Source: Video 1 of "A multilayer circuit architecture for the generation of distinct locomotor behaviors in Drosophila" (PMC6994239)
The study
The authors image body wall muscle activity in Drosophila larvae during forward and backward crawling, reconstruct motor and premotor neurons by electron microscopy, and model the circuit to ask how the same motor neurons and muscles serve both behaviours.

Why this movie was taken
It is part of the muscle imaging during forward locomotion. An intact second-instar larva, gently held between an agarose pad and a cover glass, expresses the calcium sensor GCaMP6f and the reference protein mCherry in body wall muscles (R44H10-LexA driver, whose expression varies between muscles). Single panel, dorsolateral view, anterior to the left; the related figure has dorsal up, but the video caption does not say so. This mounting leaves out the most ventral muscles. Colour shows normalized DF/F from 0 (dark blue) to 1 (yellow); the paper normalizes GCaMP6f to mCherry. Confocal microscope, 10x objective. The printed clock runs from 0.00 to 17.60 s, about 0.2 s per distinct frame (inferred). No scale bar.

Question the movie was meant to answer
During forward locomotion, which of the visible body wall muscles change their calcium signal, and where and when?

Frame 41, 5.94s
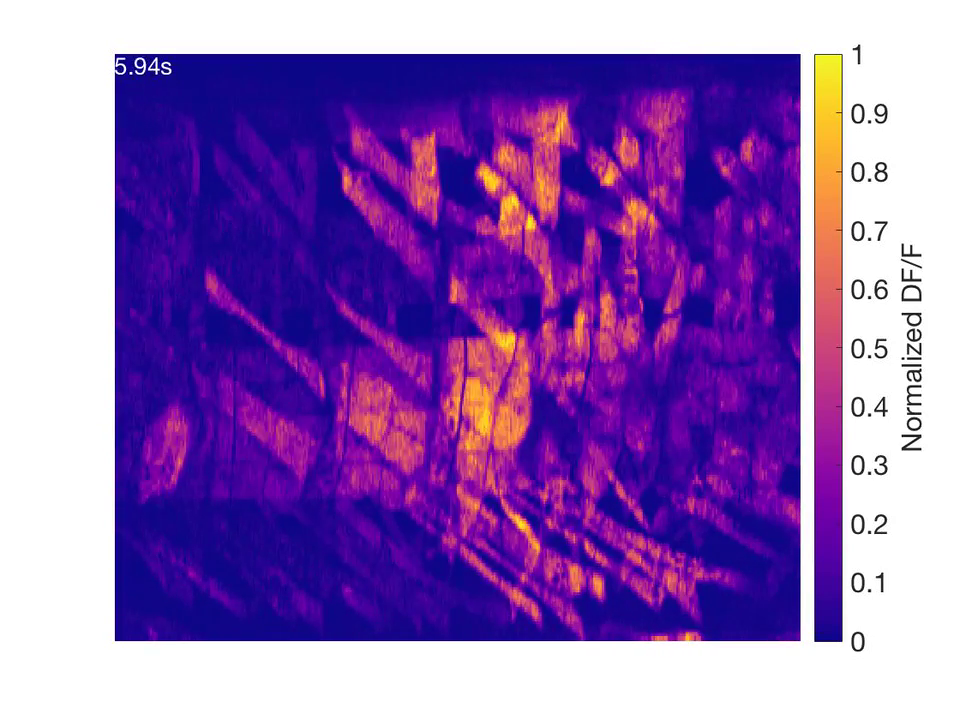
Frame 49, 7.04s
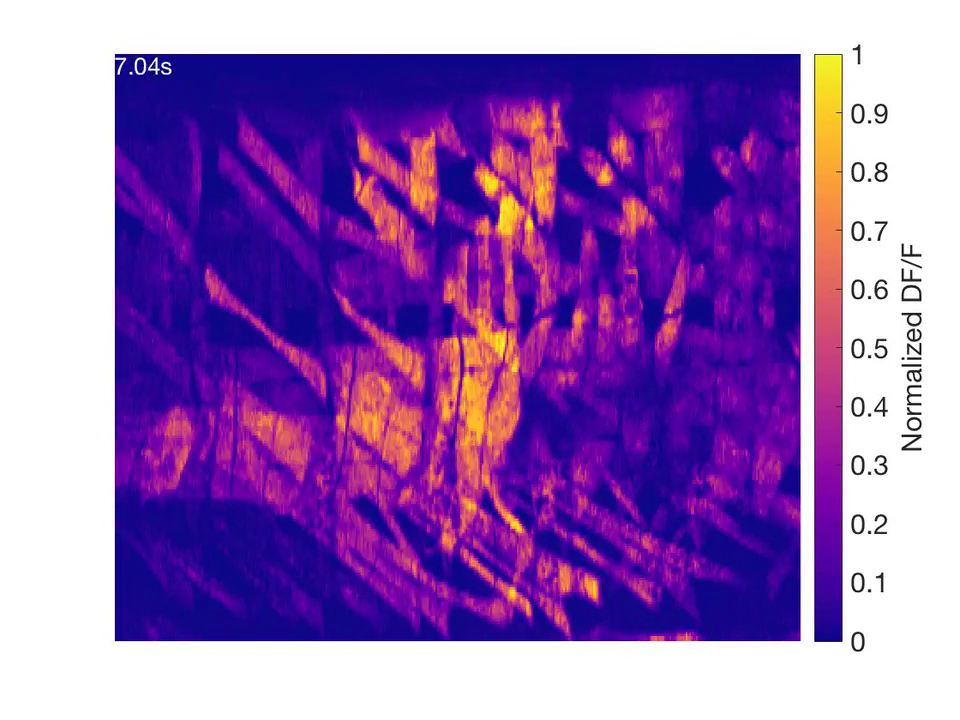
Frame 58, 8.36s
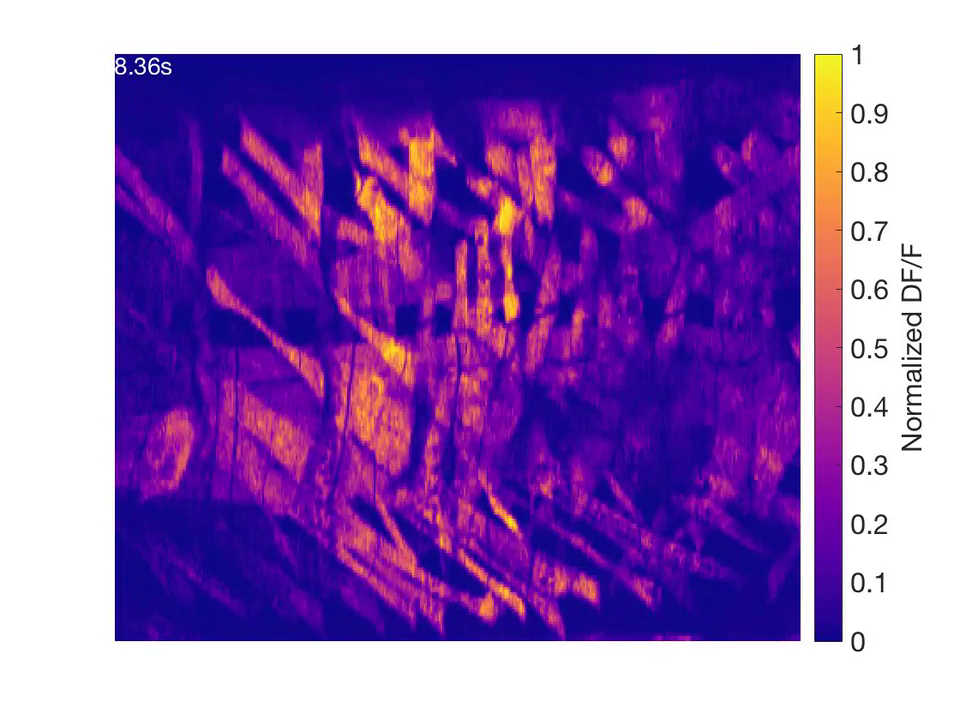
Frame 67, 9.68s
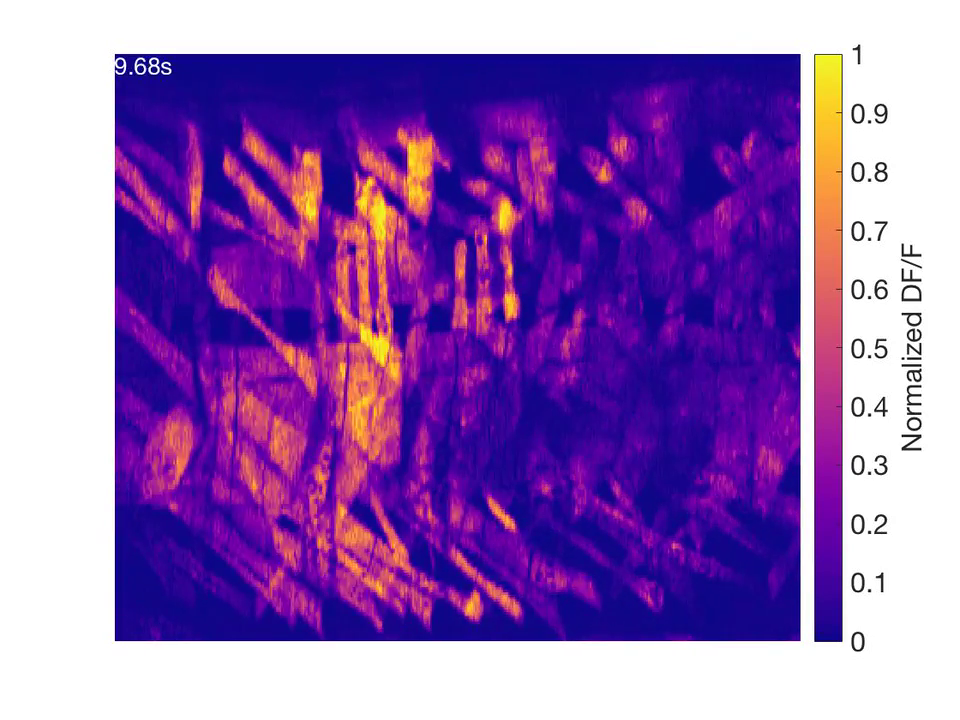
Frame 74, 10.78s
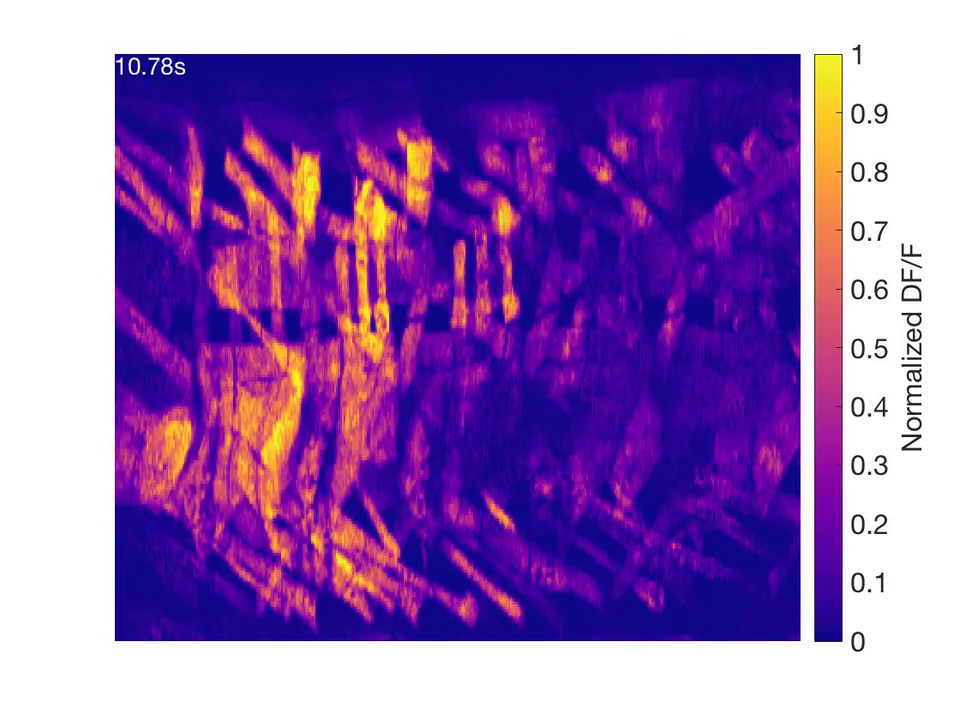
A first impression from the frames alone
A weaker flank-only second calcium rise follows the crawl wave from tail to head. Seen: after the main contraction, rear flank fibres (leaf-shaped where outlined) rise again in tail-to-head order, starting near 5.7, 10.3, 13.0, 13.9 and 15.6 s. They reach about 0.2-0.3 at the rear and 0.4-0.6 further forward. Transverse and dorsal fibres of the same segments do not rise with them. Known: the usual description of a forward wave is one recruitment per muscle per cycle, so a biphasic fibre is not explained by the background. Inference: a late motor phase, stretch feedback during re-lengthening, or a postural or anchoring role. Movement-related normalization error is the main artefact, because the body wall re-extends at this time.

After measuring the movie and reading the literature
Slanted lower-flank muscles light up again between waves
After one forward crawling wave, slanted lower-flank muscle fibres in all five segments that could be followed lit up a second time while the dorsal and transverse muscles beside them faded, and in the backward-crawling movie four same-shaped fibres brightened almost together before the wave reached them.

What cannot be tested comes first. Only the processed ratio is available, from one forward wave in one larva, so the calcium and reference channels cannot be separated, and the muscle's identity and motor drive cannot be proved.

A Drosophila larva crawls by passing a wave of contraction along its body, and the source paper describes one burst per muscle per wave. The first reader saw a second, weaker rise in flank fibres after the wave. It is there in 5 of 5 segments followed. Leaf-shaped fibres fall to 0.03-0.20 and climb to 0.20-0.40, starting near 5.7, 9.9, 13.2, 14.1 and 15.6 s from tail to head, while dorsal and transverse signal falls. Three segments are clean; the frontmost had just jumped and the rearmost is at the image edge. In the clean three the body wall moves at most about 0.3 pixel per frame at onset, and the same measure catches a 2-pixel jump elsewhere.

The rise is not strictly confined to these fibres. They are the largest rising region in all five segments, but thin lower fibres join weakly in one, and a dorsal patch rises in the rearmost.

In the backward movie, four of six boxed segments show same-shaped fibres brightening almost together while the body is still, before the wave reaches them; a border fibre and weaker dorsal patches in the rear also rise. After the backward wave there is no second rise in three of four segments. This movie therefore shows that the fibres can be active apart from a wave, but does not repeat the forward sequence.

A fixed late phase of the wave fits poorly, since lags range from 2.9 to 6.8 s. Stretch during re-lengthening fits poorly where segments were already still. The best account is activity of a restricted ventral set between waves. Slant, taper and position suggest ventral acute muscles 26 and 27. A postural act under the coverslip remains possible.

The paper does not report this in the passages and figures examined. Its movie panel ends before the three front segments rise, muscle 27 has no timing trace, and muscle 26 shows one hump, which counts against 26 within that window. Undiscussed late upticks are drawn for muscles 8 and 29.

The nearest opened paper shows lateral transverse muscles co-contracting between waves under A31c and A26f neurons. What is left as new is a different, ventral set rising while transverse signal falls. The source paper lists A26f among inputs to motor neuron 27, a lead only. I score this as a new case of a known kind.

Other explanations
1. Movement, focus or mCherry-ratio artefact (about 10%). For: only the processed ratio exists; s1 follows a jump; s5 is at the edge. Against: leaf-shaped outlines, still body in s2-s4, falling neighbours, Video 2 transient in a still animal.
2. Stretch feedback during re-lengthening (about 10%). For: it follows contraction in each segment. Against: s3 had been still for seconds before 13 s, and Video 2's transient has no local movement. Pull from a distance is not excluded.
3. A fixed late phase of the forward wave (about 20% as the whole story). For: tail-to-head order in 5 of 5; no second rise after the backward wave in 3 of 4. Against: lag 2.9-6.8 s; s2 and anterior s3 almost together; near-synchrony in Video 2.
4. Twist, bend or partial escape posture under the coverslip (about 25%, overlaps with the best explanation). For: VA26 is active in rolling, near-simultaneously across segments; the near-synchronous event fits a postural act. Against: no bend seen, and no strong joining of the other rolling muscles.
5. Slow decay or unmasking of overlapping fibres (<5%). Against: the signal rises from 0.03 to 0.27-0.34 in s2 and s3.

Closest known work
Nearest: PMC10409504 (opened, passages): lateral transverse muscles co-contract in all segments between waves, controlled by A31c and A26f. Same: a chosen muscle set active in the interwave gap. Left as new: a different, slanted ventral set rises here while transverse signal falls, staggered after a forward wave. No VA1/VA2, MN26 or MN27 mention was found in the passages searched.
PMC13615696 (opened, passages): in evoked rolling, VA26 is active, homologous muscles nearly together across segments; VA27 rarely scored. Differs: rolling, with many other muscles.
PMC11265794 (opened, passages): protopodia are planted after the swing. Differs: no muscle imaging; possible function only.
PMC4559423 (opened, passages): premotor inhibition lagging the motor wave by several segments. Differs: no second muscle burst.
PMC4637366, PMC8134441, PMC4980426, PMC6572865: search results only, not opened.

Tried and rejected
- Motion artefact: flow shows still segments at onset in s2-s4 and catches the real jump of s1. Not rejected for s1.
- Duplicate frames and display: every third frame removed; second rise well below saturation.
- Whole-segment or tile brightening: rejected by difference images and dorsal controls.
- Strict exclusivity to the leaf fibres: tested and NOT upheld; thin lower fibres, a border fibre and some dorsal patches also rise.
- Fixed-lag second wave: lags of 2.9-6.8 s speak against it.
- Second rise after the backward wave: absent in 3 of 4, confounded in 1.
- Separate GCaMP and mCherry channels: not available.

